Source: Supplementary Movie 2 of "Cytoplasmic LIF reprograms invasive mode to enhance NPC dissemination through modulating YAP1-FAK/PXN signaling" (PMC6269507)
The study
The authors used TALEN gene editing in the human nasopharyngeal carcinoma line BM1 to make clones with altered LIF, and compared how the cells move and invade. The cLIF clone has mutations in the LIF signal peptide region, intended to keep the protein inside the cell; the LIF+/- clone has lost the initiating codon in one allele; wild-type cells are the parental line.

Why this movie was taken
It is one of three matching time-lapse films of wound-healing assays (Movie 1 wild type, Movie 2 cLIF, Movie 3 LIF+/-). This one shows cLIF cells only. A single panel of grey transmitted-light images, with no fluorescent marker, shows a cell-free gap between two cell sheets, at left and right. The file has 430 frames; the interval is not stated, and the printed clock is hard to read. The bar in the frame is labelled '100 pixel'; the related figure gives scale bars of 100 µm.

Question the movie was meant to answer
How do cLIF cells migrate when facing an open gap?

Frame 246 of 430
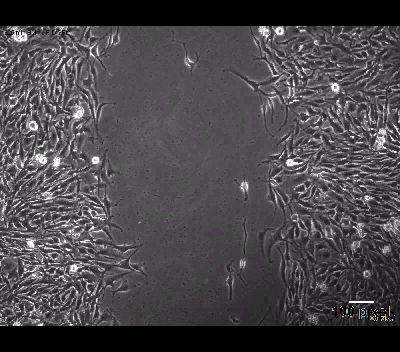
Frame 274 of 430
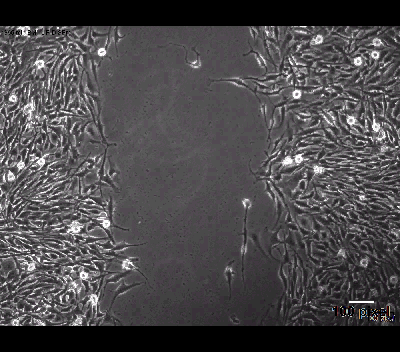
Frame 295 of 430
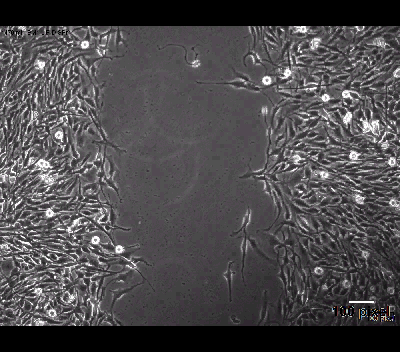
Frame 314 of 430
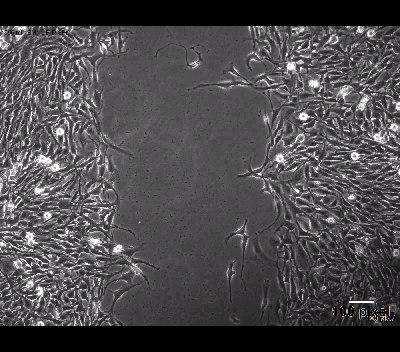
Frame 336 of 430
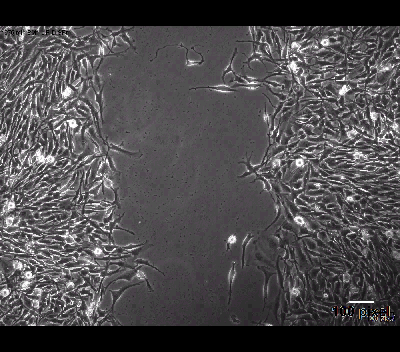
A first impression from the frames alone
Gap cells repeatedly line up in straight, tip-to-tip files parallel to the margins. Seen: a long straight process runs along the gap at 246-274. From 365 daughters and neighbours form a nearly straight file, and a second parallel strand is joined by 430. Free cells mostly travel along the gap, not across it. The cells are not confined there, so simple crowding does not explain the shared axis. Inference: grooves or residues left when the gap was made, an adhesive track laid by earlier cells, or tension between tip-joined cells could set the direction. If it is a track, it would divert effort from closure and bias wound-width measurements.

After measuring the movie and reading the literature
A few gap cells form wound-parallel files
In one film of a scraped cell layer, four of six free cancer cells in the gap lay roughly parallel to the wound, and a few of them formed two straight strands; marks left by the pipette tip are a possible guide, but no mark was found under the strands.

The tests that would settle the cause, turned scratches, barrier-made gaps and surface imaging, cannot be run on these files. The one available substrate test was negative: no line was found beneath either strand before cells arrived, although marks fainter than about 1-2 grey levels would be missed.

What is seen is still clear. In the lower right of the cLIF gap, a detached cell travels down the gap and meets the long process of another free cell, giving the straight strand of frames 246-274. That strand does not persist: the cell steps sideways, rounds up and divides. In this one division the two daughters separate across the gap, yet within about five frames both stretch along it while side by side, and then slide into single file. A third cell completes the file. By the end two strands lie within 1.3 degrees of vertical.

The pattern is not a rule for all gap cells. Counted cell by cell, 4 of 6 free cells are mostly within 20 degrees of the wound axis and 2 of 6 are not; two of the four come from one joined founder. Fingers from the left sheet point across the gap.

The cause is open. Grooves from the pipette tip are the leading inference, at about 40%. The tip was used, such tips are known to leave parallel grooves, and the wild-type film has wound-parallel lines on its dish. Against this, wild-type cells cross those lines without forming files, one cell left its column sideways, and an upper cell that seemed to share the file's column proves to be passing through it at a tilt, attached to an oblique finger until late. Contact and tension between joined cells is a strong rival: both strands straighten as cells connect. It does not readily explain the daughters' turn, which came before they touched the third cell. An earlier trail is unlikely for the left strand, because earlier travel was 10-15 px away.

Neither the wild-type nor the LIF+/- film has comparable free elongated cells, so genotype dependence cannot be judged, and no effect on closure was measured. The paper's only figure of this assay appears to stop before the files form, and the passages read do not mention them. Groove formation and contact guidance are known. What remains is one unreported, small example that would justify checking the dish surface in scratch assays.

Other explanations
(a) Tip-to-tip contact and tension, no substrate cue (30%). FOR: A-B and C-D2 straighten on joining; both strands are tethered at 415-430. AGAINST: daughters elongate along the gap at 358, before meeting C at about 376; C was vertical from about 115, although it was joined to B then.
(b) Sheet-edge cue, or chance in one small group (15%). FOR: few, related cells; lower-right sheet mildly vertical (0.12 to 0.38). AGAINST: mid-right sheet points across the gap (-0.29 to -0.45).
(c) Adhesive or membrane trail from earlier cells (10%). FOR: known in other cells; S2 lies near A and B's earlier path (x 240-249). AGAINST for S1: it formed at x 231, where no earlier gap cell was seen between y 192 and 262.
(d) Other or combined (5%). Division axis alone does not fit the 1 division. Image artefact and crowding rejected: separate cells on open substrate.

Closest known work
PMC6718675 (opened in passages): nearest. Same assay; grooves parallel to the scratch, relief 40 to 160 nm; closure not impeded. The passages found report no cell orientation or files. Left as new: only an example of free cells in wound-parallel files, with no demonstrated link to grooves. PMC12731330 (opened): scratching can damage or remove matrix. PMC10431708 (opened): fibroblast tracks as adhesion and steering cues for cancer cells; no such prior trail seen under S1. Abstract openings only: PMC7357833, PMC5662575 (contact guidance); PMC7521479, PMC7614879 (division follows the interphase axis through retraction fibres); PMC9091308 (vesicle-rich trails).

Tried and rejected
Median column profiles were dominated by grey-level quantisation. Global line search failed its injection control. First structure-tensor script crashed. Rerun control flipped sign as expected (0.116 to -0.116), but the index was weak late. The pooled angle count was region-selected; replaced by a check. Shared-column argument withdrawn as strong support after a check. LIF+/- peaks near x 205-217 coincide with a stuck round cell and were not counted as marks. The WT marks are clear in two stretches (y 30-130 and 380-440), not the whole height.

